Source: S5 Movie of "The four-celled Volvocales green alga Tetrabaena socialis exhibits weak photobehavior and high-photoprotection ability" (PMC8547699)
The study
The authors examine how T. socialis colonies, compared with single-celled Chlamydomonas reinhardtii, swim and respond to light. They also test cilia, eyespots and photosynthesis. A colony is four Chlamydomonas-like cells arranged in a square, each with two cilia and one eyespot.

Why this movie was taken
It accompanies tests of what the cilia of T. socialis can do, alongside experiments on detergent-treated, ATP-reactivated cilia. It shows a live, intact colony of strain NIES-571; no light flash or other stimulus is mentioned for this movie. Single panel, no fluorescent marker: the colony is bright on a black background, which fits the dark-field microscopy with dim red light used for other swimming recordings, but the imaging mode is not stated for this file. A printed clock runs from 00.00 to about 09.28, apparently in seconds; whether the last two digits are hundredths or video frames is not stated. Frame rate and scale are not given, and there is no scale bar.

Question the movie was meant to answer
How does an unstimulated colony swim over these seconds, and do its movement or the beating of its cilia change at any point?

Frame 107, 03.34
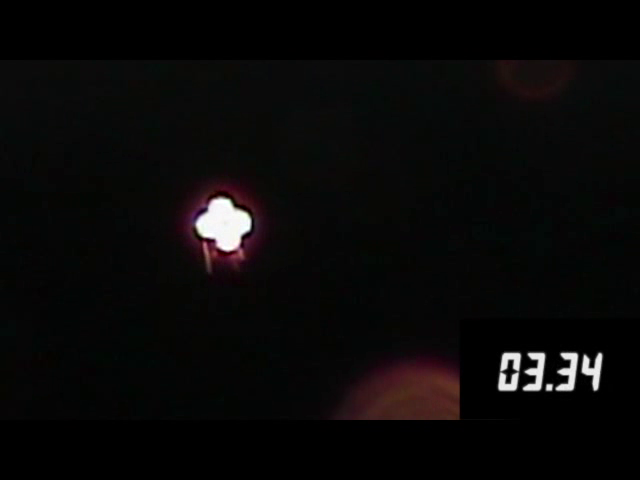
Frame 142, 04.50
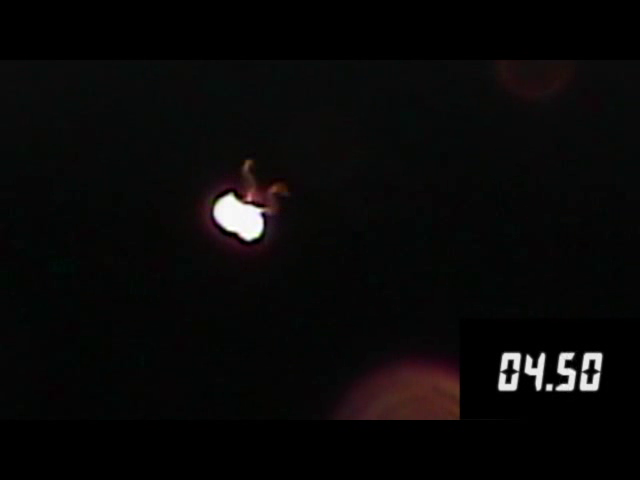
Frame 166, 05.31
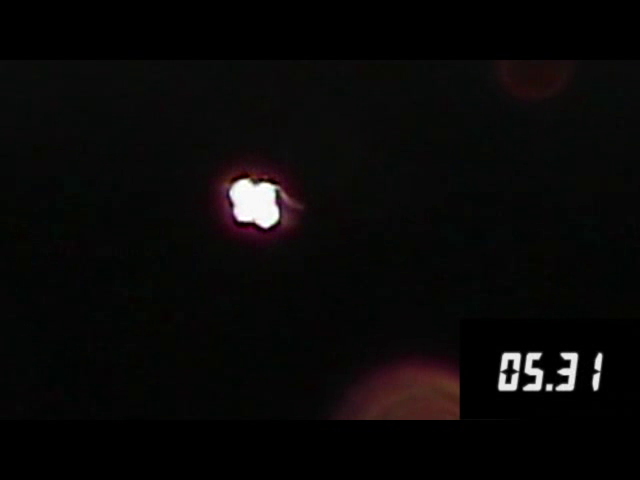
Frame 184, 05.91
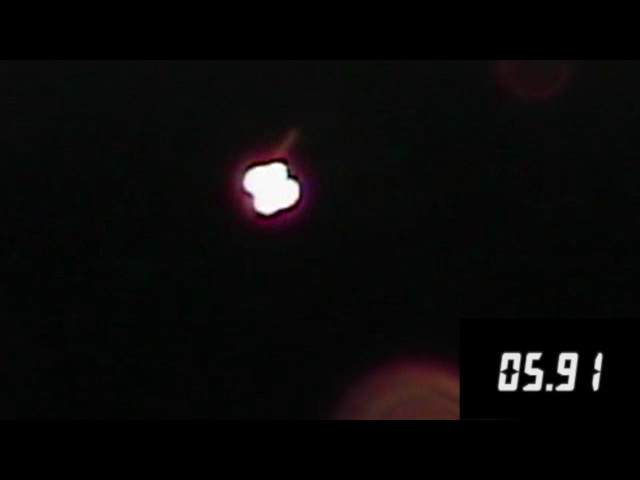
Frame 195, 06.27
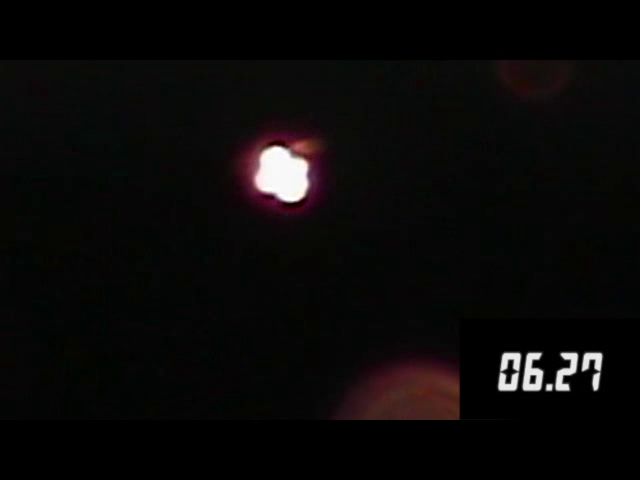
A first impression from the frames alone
Neighbouring cilia held forward carry similar double bends at the same time while the colony hardly moves. Seen: at 04.14-04.40 two neighbouring cilia both have a zigzag with opposite bends and stay ahead of the cells. At 04.50 one is S-shaped and its neighbour curls. During fast swimming at 00.93-01.20 the cilia instead spread widely, some toward or along the flank. Established: Chlamydomonas's symmetric waveform holds cilia forward with bends travelling along them. Inference: a spontaneous waveform change in some cilia could cancel the forward pull of the others and cause a stall instead of a reversal. Zigzags at 00.00-00.10 during fast swimming, the viewing angle and sparse sampling remain strong objections.

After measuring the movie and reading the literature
Cilia bend sharply while the colony stalls
In the one stall filmed, of one four-celled alga, the two or three cilia we can see are held forward and are S-shaped more often than during fast swimming; the authors already describe this stop and a change of beat in the movie legend.

First, the limits. This is one stall of one colony, with at most about three of eight cilia resolved. At about 30 frames/s against a beat of about 16 Hz, wave direction and symmetry cannot be read. Calcium was not measured, and my bend measure was not checked by hand tracing.

The colony swims fast, nearly stops, then creeps and recovers: 80-92 px/s in frames 11-41, 3-10 in 59-119, 17-20 in 131-143, up to about 60 later. The first reader's frames belong to the slow restart.

The double bends are real. One cilium or group returns to a sharp Z at 127, 131, 135, 139 and 143. Its neighbour also bends twice, but both are clearly alike in only about 3 of the 12 cited frames, and not at 131. Similar shapes at one moment are no sign of synchrony: one repeats every four frames, while the other has no stable rate.

Are they more than recovery strokes? In side views of similar body aspect, cilia were strongly bent in 32% of fast frames but 80% and 94% of frames in two stall windows, and they lay slightly further forward. This favours a changed beat. Several results weaken it. Crossing cilia can merge and inflate the measure. Zigzags occur in fast swimming, and straight-looking cilia occur early in the stall. A narrow fan is not specific to the stall, reach is not reduced, and no flank contrast was measured. I put a real change of beat at about 70%.

That it causes the stall, is symmetric, or depends on calcium is inference. That only some cilia changed is untested.

The paper already makes the main claim. The S5 legend says the colony stopped by converting its waveform from asymmetrical to symmetrical at 2-5 s. S3 Fig shows calcium-reactivated axonemes beating symmetrically, though its gentle waves do not resemble the sharp live bends. The text cites S5 as 'backward swimming', whereas backward motion here never exceeds about 5 px/s in the stall. The later correction does not mention S5. Spontaneous symmetric beating is also described in Chlamydomonas.

No stall appears in 11 tracked S1 colonies or in the S4 colony, but those records are short. What is left is a modest measurement consistent with the legend, and a mismatch between text and legend. High-speed filming of several spontaneous stops, tracing each cilium, would test cause, symmetry and partial conversion.

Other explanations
1) Ordinary recovery strokes, sparse sampling, viewing angle and merged cilia: about 20%. For: zigzags in fast swimming, bent recovery strokes in S3 Fig, straight-looking cilia at 80, 84 and 87, colony turning, mask merging. Against: 80% and 94% against 32% at similar body aspect; but body aspect does not fix the beating plane.
2) Partial conversion, some cilia bending and others rowing (a version of the leading explanation, about 15%, inside its 70%). For: stop, not reversal; slow forward creep with bent cilia. Against: no rowing cilium identified beside a bent one; most cilia unseen.
3) Surface contact or snag as the cause of the stall: about 6%. For: translation stops while the colony turns. Against: it turns freely through face and side views. Contact could also trigger a beat change.
4) Swimming along the optical axis: about 2%. Side views at 84-103 put the axis in the image plane and still show no progress.
5) Video artefact: about 2% (no duplicates; no obvious comb).

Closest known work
Nearest: PMC8547699 (source; opened): same movie, same stop, same waveform-conversion explanation. What is left: a measurement of S5, and the mismatch between 'backward swimming' in the text and a stop in the legend and track.
PMC13456279 (correction; opened): does not change the S5 claim.
PMC11621555 (Chlamydomonas; opened at passages): symmetric waveform described as transient and spontaneous in wild type; differs in single cells that swim in reverse.
PMC7616082 (Pyramimonas octopus; opened at passages): spontaneous stops, and shocks with flagella thrown forward; differs because its stops have quiescent flagella.
PMC7616084 (Gonium; opened at passages): flagellar frequency responses to light; no spontaneous stop in the passages read.
PMC2920248 (Volvox): abstract only, not opened.

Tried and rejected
Angle and intensity spectra: mostly weak or inconsistent. Body-registered spectra: right group regular, neighbour unstable, other windows mixed; true frequency unrecoverable (7.6 Hz may be 22.4 or 37.6 Hz). Flank signal beyond 75 degrees: median zero in both states, so the 'along the flank' contrast was not supported. Lateral spread: not specific to the stall. Reach: not reduced. Reversal: not found. First S1 tracker failed on low contrast; the second found 11 moving colonies and no stall. Missing: hand-traced single-cilium curvature, blinded scoring, and a test allowing for correlated frames; not run within the call limit.

